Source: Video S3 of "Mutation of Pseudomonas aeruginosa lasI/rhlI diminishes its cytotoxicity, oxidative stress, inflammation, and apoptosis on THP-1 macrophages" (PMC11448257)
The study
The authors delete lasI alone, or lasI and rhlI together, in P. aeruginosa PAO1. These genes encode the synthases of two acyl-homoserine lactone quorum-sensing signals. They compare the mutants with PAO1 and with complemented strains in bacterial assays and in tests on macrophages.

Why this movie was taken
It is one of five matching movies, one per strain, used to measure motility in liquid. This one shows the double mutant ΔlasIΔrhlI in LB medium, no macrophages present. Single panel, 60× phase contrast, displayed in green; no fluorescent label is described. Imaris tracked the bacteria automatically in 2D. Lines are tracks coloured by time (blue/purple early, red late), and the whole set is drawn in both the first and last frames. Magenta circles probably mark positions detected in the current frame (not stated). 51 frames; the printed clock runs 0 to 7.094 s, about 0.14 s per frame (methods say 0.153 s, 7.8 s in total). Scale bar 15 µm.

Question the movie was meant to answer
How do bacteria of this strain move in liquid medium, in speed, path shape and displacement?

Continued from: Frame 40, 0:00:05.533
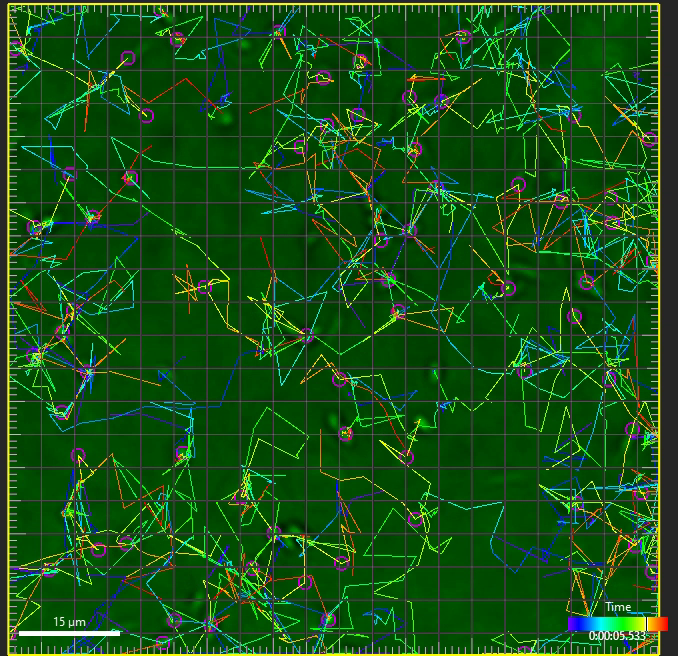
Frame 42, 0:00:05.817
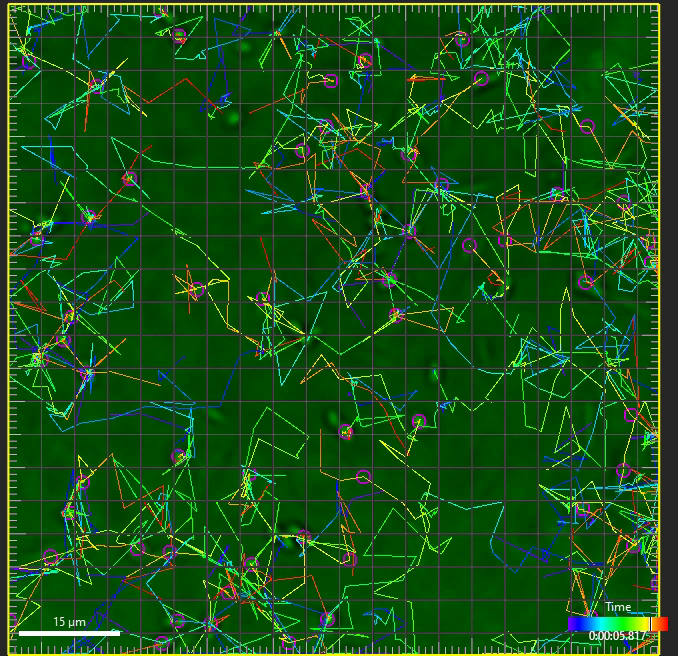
The upper-left double-mutant swimmer stops on reaching the resting hub cell. Its body settles against that neighbour and moves less than about 1 µm per step, so contact or a motor pause has ended a run of seven forward steps since its back-up. A detection leaves this spot back toward the upper left by about 3 then 6 µm, but both bodies remain behind, so this is a false link rather than a reversal.

The long rod that came through the upper centre swims on into the upper right: its detection advances about 3.7 then 3.2 µm on a nearly straight course, near 26 and 23 µm/s. The elongated body lies under it and along its heading, as expected for a rod pushed by polar-flagellum thrust.

The lower rod of the resting pair is circled again where its body had stayed, after a 6 µm link from the bodiless hairpin. At far right, a resting cell loses its circle for one time point as a broad out-of-focus smear lies over it, probably a passing swimmer.

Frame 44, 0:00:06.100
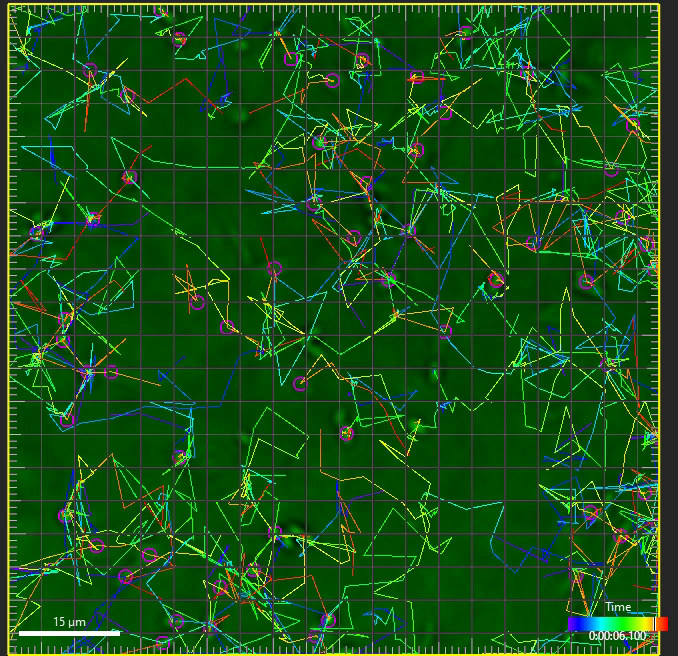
The long rod in the upper right keeps swimming forward, although its track seems to turn back. Its body advances about 3.7 and 4 µm, near 26 µm/s, on the same line. The detection that had followed it instead comes back about 3.9 then 3.5 µm to near where the outward run began, with no rod under it. That hairpin is therefore a link to other detections, not a reversal. At the end another swimmer crosses the rod almost at right angles, which makes its identity less certain for one frame.

The upper-left swimmer stays beside the hub cell it reached, the two bodies remaining side by side, so its pause continues.

Right of centre, another detection jumps about 7 µm, near 48 µm/s, then moves less than 1 µm. The rod at that endpoint was already there before the jump, jiggling by about 1 µm, so no swimmer stopped here.

The resting pair stays although the lower rod loses its circle, again arguing against flow.

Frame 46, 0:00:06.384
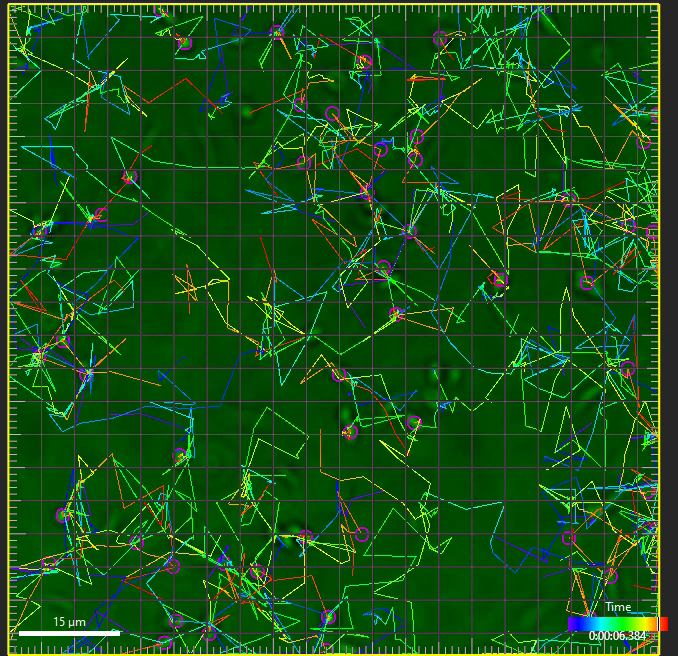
The long rod in the upper right of the double mutant stops and begins to move back. After a steady outward run its body shifts only about 0.5 µm in one step, then about 2-3 µm the opposite way, still lying along the same line. In other work *P. aeruginosa* cells pause for a moment when the flagellar motor switches (PMC6759568), so this may be the start of a reversal, although a swimmer crossed here just before. Its former track goes another 5 µm away and halts on a blurred resident already there, so that apparent run is a false link.

The upper-left cell that had paused beside a hub cell leaves again: one rod stays and another moves off in steps of about 3.4 and 3 µm, near 20-25 µm/s, on almost the heading of its arrival. A motor that stopped and restarted would give this, though either of the touching rods might be the one that left.

Beside the upper rod of the resting pair, elongated and pale bodies appear, one ending about 3.5 µm from it, uncircled; swimmers probably arrived or came into focus. The pair itself stays, its lower rod circled again. The rod right of centre only jiggles.

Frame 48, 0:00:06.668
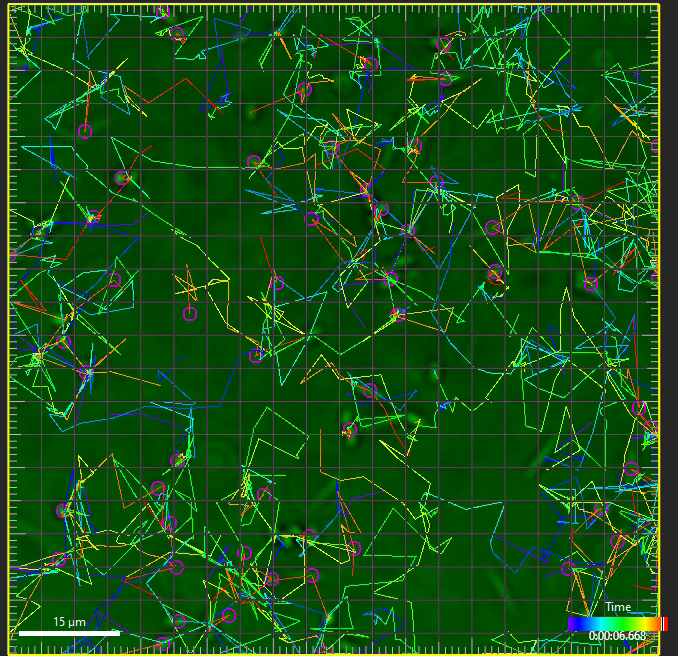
The long rod in the upper right now runs back the way it came, which gives a strong reversal candidate. Its body retraces its outward line by about 5 µm per step, near 35 µm/s, without having turned round, as a cell does when its polar motor switches direction and the flagellum pulls instead of pushing. The swimmer that crossed it at the turning point leaves some doubt about identity.

In the sparse right half, an elongated body that the tracker never circles appears at three successive time points, about 6 µm apart, near 42 µm/s, along its direction of travel and bending only slightly. Omitting such cells would probably bias the measured speed of this strain downward.

The cell that left the hub swims on toward the area left of the resting pair by about 2.3 and then 3 µm, near 16-20 µm/s. A sharp rod lies under its detection, while a circled rod nearby holds within 1 µm. Farther left, another detection jumps over 7 µm through apparently empty medium, so tracking error is likely there.

The pale body beside the pair's upper rod is gone within one frame, so it probably swam off or left focus. The pair stays.

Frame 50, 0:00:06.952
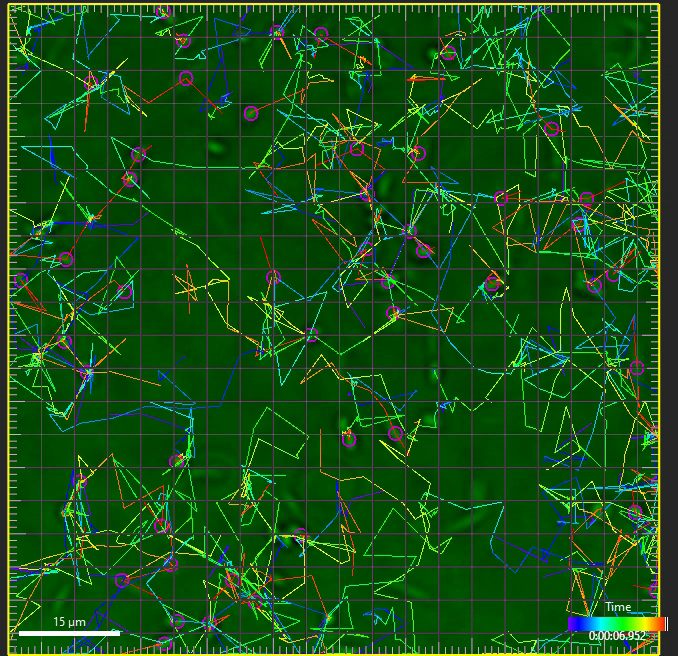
Two double-mutant cells swim through the sparse area below the resting pair, both unseen by the tracker. The earlier fast swimmer continues in steps of 7-8 µm, near 50 µm/s, curving somewhat. A second elongated body, coming the other way, covers about 7 and then 8 µm, also near 50 µm/s. Their paths meet, so both bodies are visible side by side, and each lies roughly along its own course, as polar-flagellum thrust predicts. Opposite headings in one place again exclude flow.

The cell that left the hub continues forward by about 3.5 then 4 µm, near 25-28 µm/s, on a gently curving course with its body under the circle. Sustained forward steps fit one run. The rod running back from the upper right makes one more long step of about 7 µm and is then no longer clear.

In the upper centre, a detection jumps more than 8 µm onto a body already present there at the start, so that step is not propulsion. The rod right of centre shifts only about 1.5 µm, and the resting pair stays.

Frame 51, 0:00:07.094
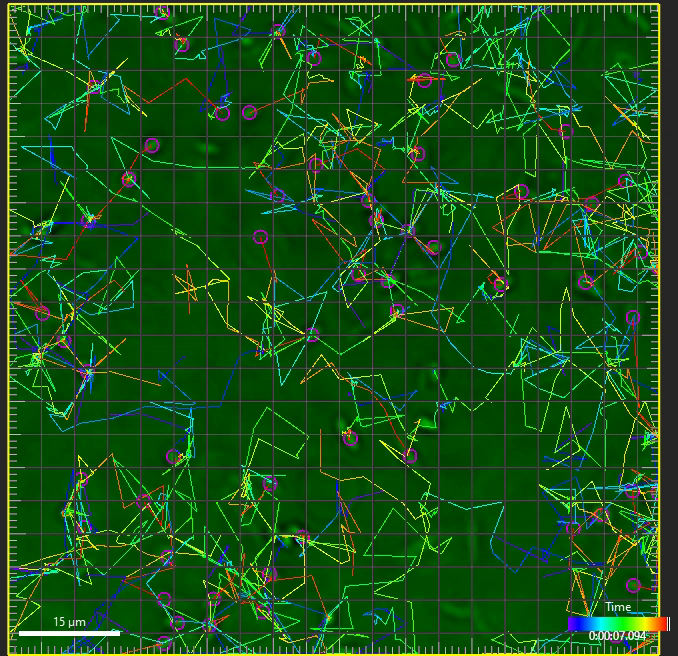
The double mutant ends as it began, with resting cells among swimmers. The cell left of the resting pair adds another forward step, about 4 µm or near 28 µm/s, on its gently curving course. Its visible body has now made seven steps at about 16-29 µm/s without a turn, some 22 µm since it left the hub cell, which fits one motor driving a single run. Below the pair, the curving fast swimmer moves on, while an upright body lies back along the other swimmer's path; that could be a reversal or a different cell.

Right of centre, a bright circled rod moves about 1.6 µm in 0.14 s, more than diffusion usually gives, but it has only jiggled about one place so far. The resting pair stays, still uncircled, and several other detections jump 6-7 µm without a clear body.

Taken together, losing LasI and RhlI leaves flagellar swimming working in many cells, at roughly 15-60 µm/s. Pauses are visible, and at least two cells probably reversed, one of them briefly. Missed swimmers and false links limit the tracker's speed, path shape and displacement. Only the matching strains could show whether motility is altered.

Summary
*P. aeruginosa* swims by turning a polar flagellum; drag at this scale stops a cell as soon as its motor stops. The ΔlasIΔrhlI population stayed mixed from 0 to 7.09 s. Several hub cells, and the upper rod of a resting pair, ended within about 1 µm of where they began. A freely suspended rod should diffuse roughly 3 µm in that time, so these are probably attached or tethered. The pair's lower rod wandered about 4 µm, as a suspended idle cell would.

Among them, other cells swam in different directions, ruling against flow. One rod crossed about 52 µm almost straight from 0 to 1.28 s, near 40 µm/s. A sharp rod in the upper left swam at 10-30 µm/s, nearly stalled around 2.9 and 3.7 s, backed up at 4.4-4.5 s, ran on, stopped beside a resting cell near 5.7 s, and probably left it again at 6.2 s. A faster neighbour stopped at about 3.7 s, restarted near 4.5 s, and probably became the long rod that turned back near 6.2 s. Overall behaviour showed no clear trend.

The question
Partly. Double-mutant cells swim without the two signals, at roughly 15-60 µm/s. Paths are straight or gently curved over 10-50 µm, with occasional pauses and probable brief reversals. Best evidence is at 0-1.276, 3.405-5.533, 4.256-5.249 (a rod right of centre, 48 µm at about 43 µm/s) and 6.100-6.810 s.

Following visible bodies, runs seen in at least five frames had a median near 46 µm/s (21 paths). The same measurement on the matching movies gave about 42 for PAO1, 51 for ΔlasI, 51 for its complement and 40 for the double complement. These are single fields and favour visible, straight swimmers, so they show no obvious loss of speed but cannot exclude a modest change.

The drawn tracks are less reliable. Spokes at hubs link different cells, resting cells lose their circles (5.675 s), and moving bodies carry a circle at well under half of time points. False links can raise speed, while missed swimmers lower it.

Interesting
1. Several cells stay fixed for 7 s. They probably attached to the glass without either signal, possibly by flagellum, pili or matrix. Confidence is moderate; cells might instead be dead or trapped. Test with longer films at and above the glass, viability dye, passivated glass, and *pilA* or *fliC* deletions, compared with PAO1.

2. Two swimmers pause and probably reverse (4.4-4.5 and 6.1-6.8 s). Their bodies retrace their own lines, as when a polar motor stops and switches; wild-type cells also pause briefly at reversals (PMC6759568). Motor switching may therefore persist without the signals. Confidence is moderate; another swimmer crosses at the second turn. Test with labelled flagella or tethered cells at 100 frames per second or more, with a *cheY* deletion as control.

3. Sharp, in-focus swimmers move at about 10-35 µm/s while many smeared ones move at 40-60 µm/s. Cells near the glass may be slowed, differ in ion motive force or stators (MotAB, MotCD), or swim obliquely; slow cells also simply blur less. Confidence in a true difference is low. Test with 3D tracking, a membrane-potential dye and stator mutants.

